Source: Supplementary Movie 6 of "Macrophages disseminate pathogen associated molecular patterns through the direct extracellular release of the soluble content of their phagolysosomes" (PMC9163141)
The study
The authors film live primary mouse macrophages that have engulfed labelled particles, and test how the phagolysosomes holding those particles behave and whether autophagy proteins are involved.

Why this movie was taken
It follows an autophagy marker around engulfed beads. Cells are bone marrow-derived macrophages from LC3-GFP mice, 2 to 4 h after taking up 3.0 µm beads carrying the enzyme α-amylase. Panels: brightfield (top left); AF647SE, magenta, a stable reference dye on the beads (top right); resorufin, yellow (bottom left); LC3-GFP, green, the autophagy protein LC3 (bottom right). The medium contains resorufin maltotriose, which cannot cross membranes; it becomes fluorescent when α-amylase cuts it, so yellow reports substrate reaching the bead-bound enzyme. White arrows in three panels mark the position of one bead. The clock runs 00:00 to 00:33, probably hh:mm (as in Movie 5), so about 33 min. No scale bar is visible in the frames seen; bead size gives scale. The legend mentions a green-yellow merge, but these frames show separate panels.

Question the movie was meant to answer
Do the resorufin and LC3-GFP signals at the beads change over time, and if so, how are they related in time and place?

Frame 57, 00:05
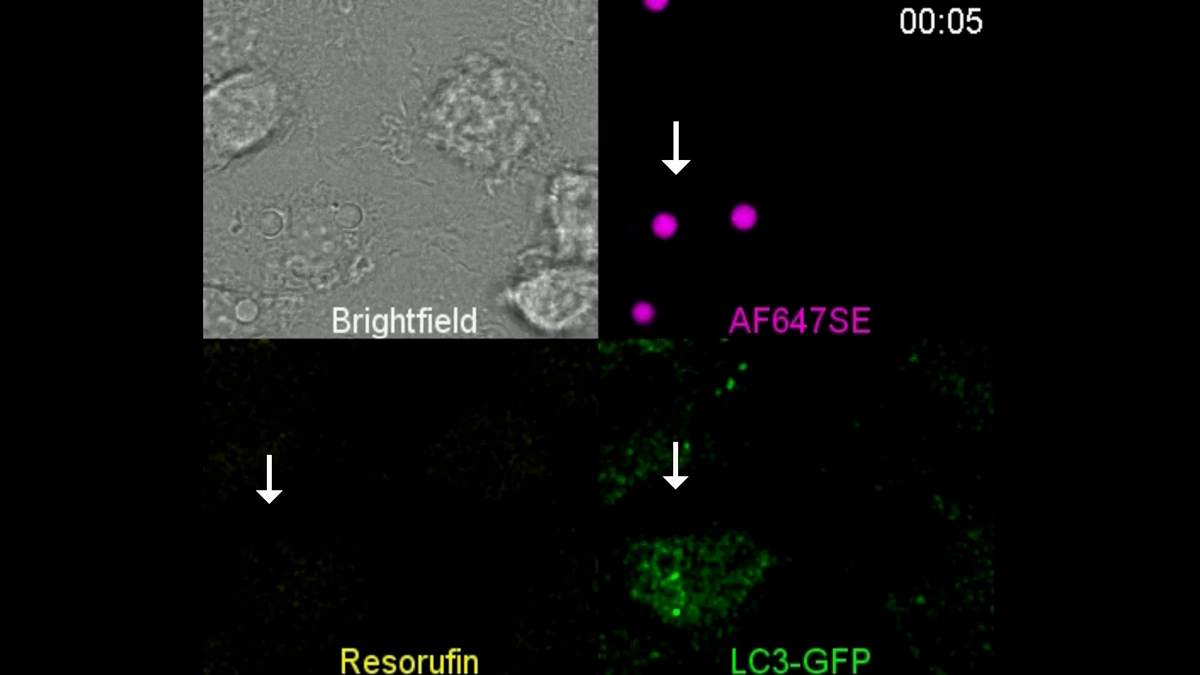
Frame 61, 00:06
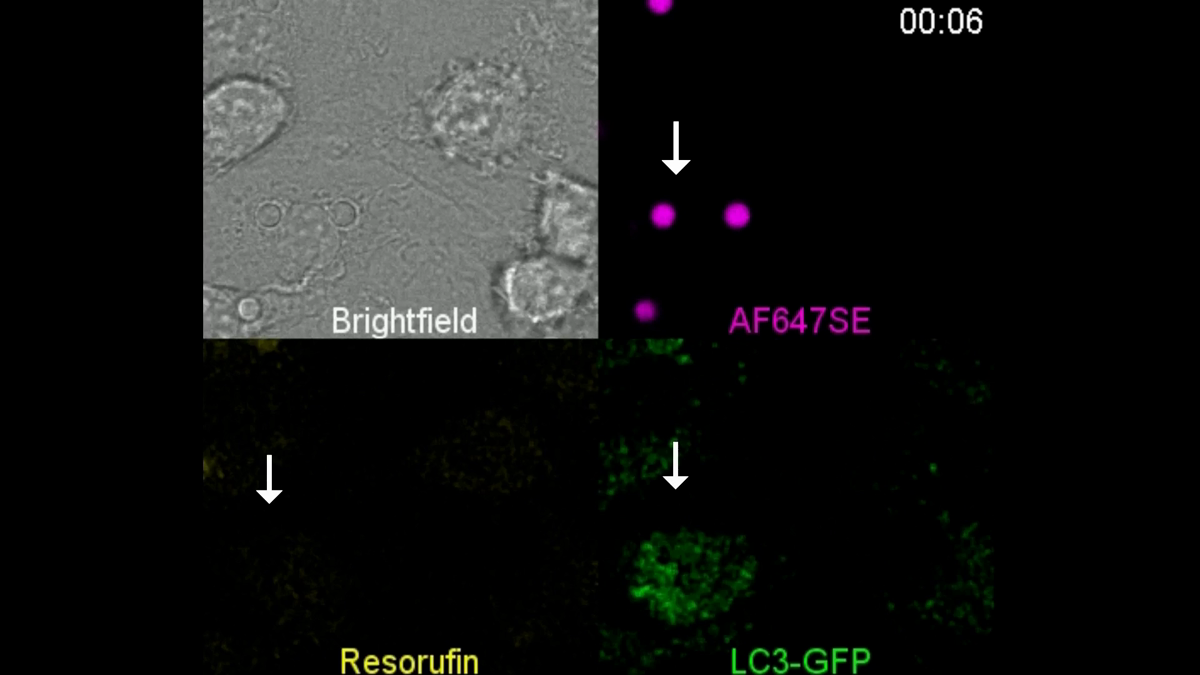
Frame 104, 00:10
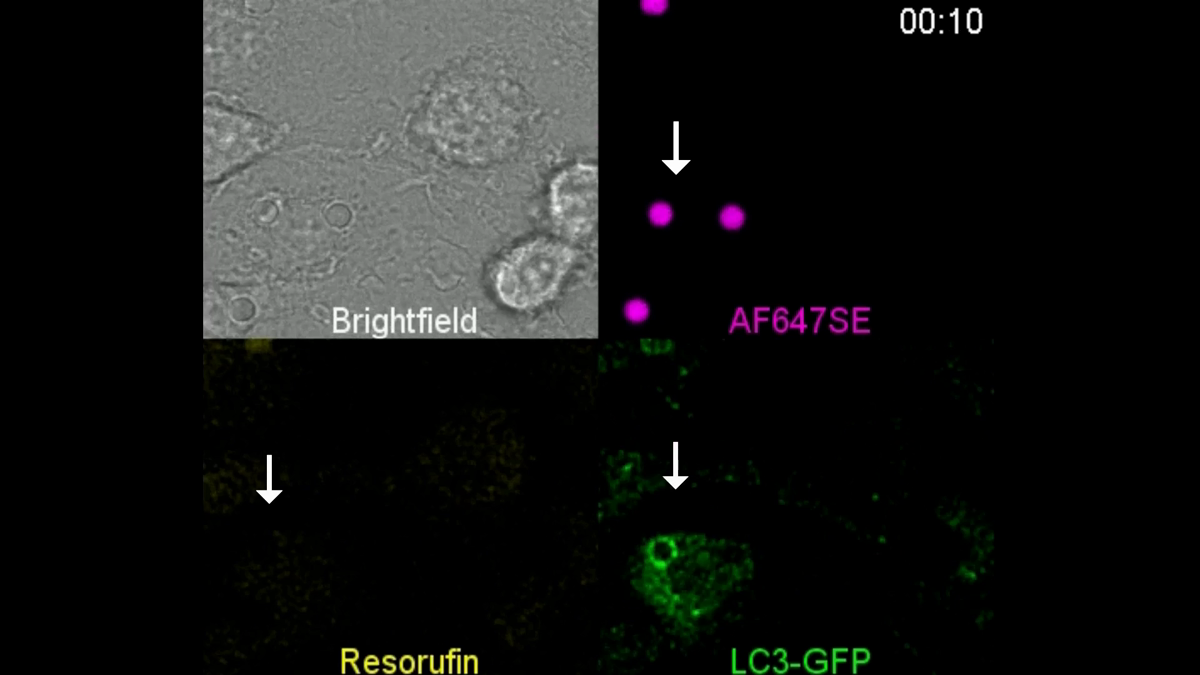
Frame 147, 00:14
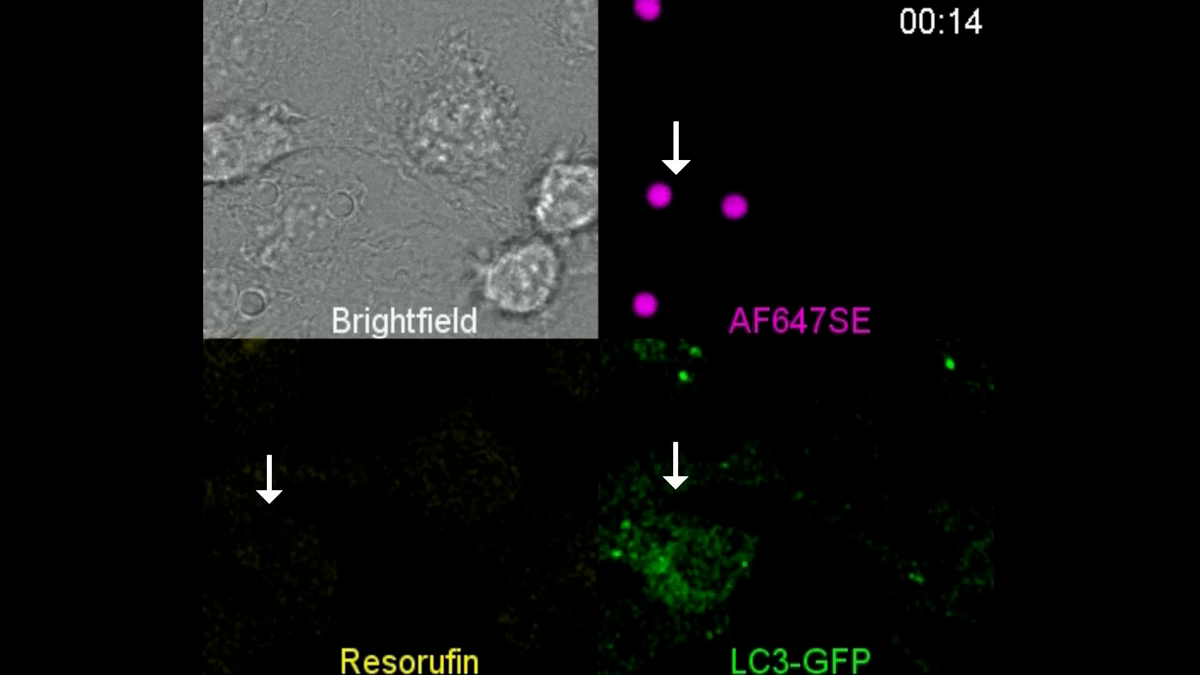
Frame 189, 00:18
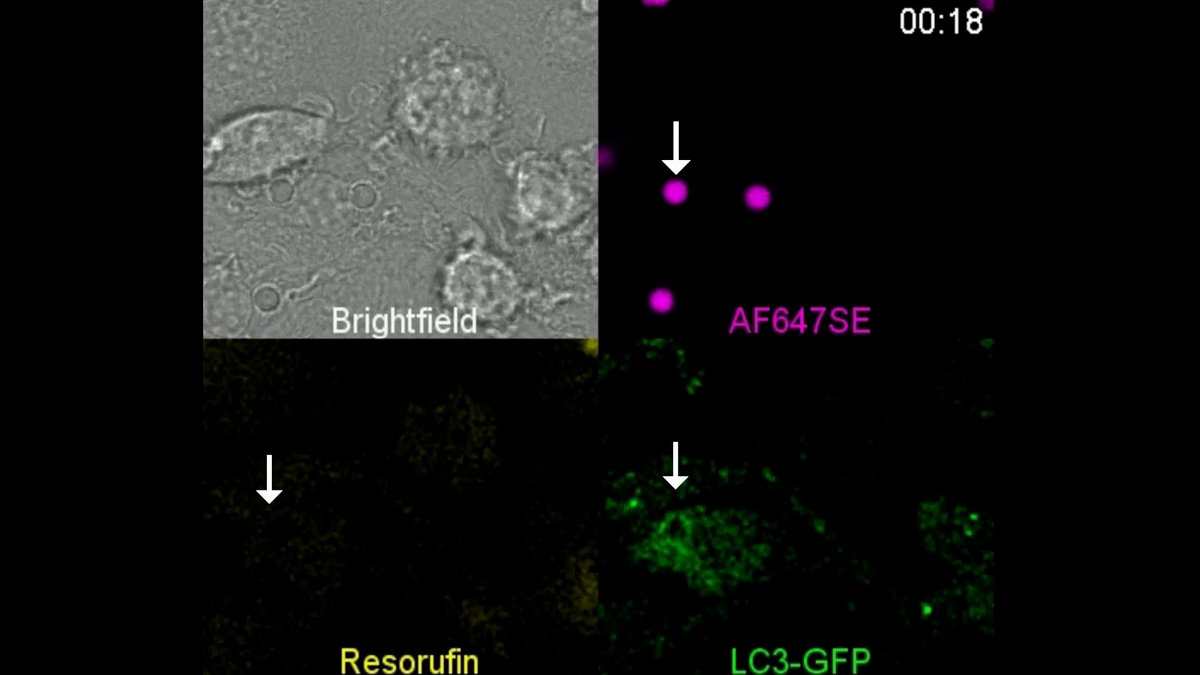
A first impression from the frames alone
LC3 coats disappear within one to two minutes, and another bead serves as a focus check. Seen: rings bright at 00:04, 00:10 and 00:18 are no longer distinct by 00:06, about 00:12 and 00:19. An AF647SE bead at the lower edge of the view dims when the focal plane shifts. It is dim at 00:06, which confounds the first loss, but stays bright through the second and third losses. At 00:32 it is dim again while the ring remains visible, so a shift of that size does not by itself hide a coat. Inference: coat removal is real and fast, and could reflect ATG4 delipidation, departure of coated membrane, or extraction of LC3. Such quick removal from a persisting single compartment is unexplained by the background.

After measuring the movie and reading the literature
LC3 coat on a re-sealed phagolysosome soon fades
At one engulfed bead whose compartment opened and closed four times, the autophagy protein LC3 that coated it disappeared within one to two minutes in two of the three losses filmed (the other was only partial), which fits known reversible LC3 coats and is visible, though not discussed, in the paper's own figure.

No test of cause is possible here: there is no z-stack, ATG4 or V-ATPase loss, or pH signal alongside LC3. What follows is one bead in one cell.

The arrowed bead's compartment opens to the medium four times in 33 minutes, shown by resorufin at 00:01-00:02, 00:07-00:09, 00:16-00:17 and 00:27-00:32. An LC3 ring follows by one to two minutes. Does the ring then truly go?

In two of three filmed losses it does. Images are about a minute apart. Ring over cytoplasm falls from 2.57 to 1.69 to 0.93 (00:10-00:12) and from 1.81 to 1.15 (00:18-00:19). Random spots in the same cell have a 95th percentile of 1.51 and a maximum of 1.77, so the third coat was only just above chance. A search-free version agrees. The first loss was overstated: the ring is weak at 00:06-00:08 (1.62 to 1.45) but a thin ring remains when the second opening renews it. The fourth coat outlasts the movie.

Focus is an unlikely reason. The first reader's edge bead dims at 00:23 while the arrowed bead does not, so it is a poor control. The arrowed bead itself keeps its size, brightness and dark GFP hole with ring on or off. Against this, cell-wide GFP is slightly higher when the ring is on (rho 0.58), the edge bead correlates weakly (rho -0.34), and the bead dye is near saturation. I put real loss at 88%.

The paper partly has this. The text says LC3 persists several minutes, and Fig. 5c shows a ring at +1 min and none at +4. It gives no rate; the authors speculate about fission.

Nor is removal unexplained in the field. LC3 on single membranes is transient and reversible, and ATG4B and ATG4D remove it. Vacuoles holding tuberculosis bacteria gain and lose LC3 repeatedly. Closure followed by ATG4 removal is my best inference, at 50%. In Movie 1 acidity returns within about a minute, but in Movie 7 LysoTracker takes about six, so the acid trigger is unproven. The bright patch during loss 2 leaves departure of coated membrane open. What remains new is the minute-scale, repeated loss, against more than 20 min on zymosan phagosomes.

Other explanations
1. Plane change hides a persisting coat (8%). For: one plane; loss 1 coincides with a dim edge bead; cell GFP correlates with the ring (rho 0.58). Against: bead A area, intensity and GFP hole hold through losses 2 and 3; the edge bead is brighter, not dimmer, when the ring is off.
2. Coated membrane leaves by fission, tubules or lateral spread (25%). For: single bright patch at 00:11; the authors propose fission with dissipation of autophagosomal components. Against: no patch stage in loss 3; patch cannot be followed at 1 min sampling, so this is untested rather than rejected.
3. Non-covalent LC3 association or extraction (10%). Untested.
4. Fresh autophagosome wraps the bead and leaves or fuses (5%). For: Beclin 1 dependence. Against: bead-sized ring appears between 00:27 and 00:28.
5. Bleaching or display scaling (2%). Against: whole-cell GFP 35-45 throughout and the ring returns.

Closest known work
Nearest, opened: PMC9163141 (source). Fig. 5c shows the same coat and its loss between +1 and +4 min. Left as new: the minute-scale time course and its repetition at one bead.
Nearest outside, opened in passages: PMC8122138. LC3 on single membranes is 'transient and reversible'; ATG4B and ATG4D remove it; zymosan washout followed for 0-120 min in RAW264.7. Same: loss from a single-membrane phagosome, with enzymes named. Differs: slower, no re-opening.
PMC7940406 (opened in passages): NOX2 oxidises ATG4B and so keeps LC3 on phagosomes. Same mechanism offered; differs in cargo and time scale. Eructophagy rates do not need NOX2, but whether NOX2 protects LC3 here is untested.
PMC9082624 (opened in passages): V-ATPase drives LC3 onto phagosomes; coats last more than 20 min on zymosan; transient LC3 on entotic vacuoles.
PMC11731705 (opened in passages): LC3 lost from about 40% of positive M. tuberculosis vacuoles, recruited several times on some, alternating with LysoTracker. Same: repeated gain and loss on one compartment. Differs: cause and time scale.
PMC7710011 (opened in passages): some bacteria transiently LC3B positive, LC3 structures shed. Differs: multi-membrane, damage.
PMC9604538, PMC8567314, PMC8408152: abstracts only, not opened.

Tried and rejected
Focus loss as the cause (bead A area and intensity, GFP hole and brightfield sharpness do not track the ring; cell GFP and the edge bead do correlate, so not closed). Edge bead as focus reporter (moves independently at 00:23). Bleaching (cell GFP stable). Chance rings (408-position null: loss 3 starts only just above its maximum). Search bias (fixed-centre repeat agrees). LC3 in Movies 1, 3, 7: no such channel. Fast re-acidification as a general rule: Movie 1 fits, Movie 7 does not clearly. Following the bright patch at 00:11: not possible at 1 min sampling.

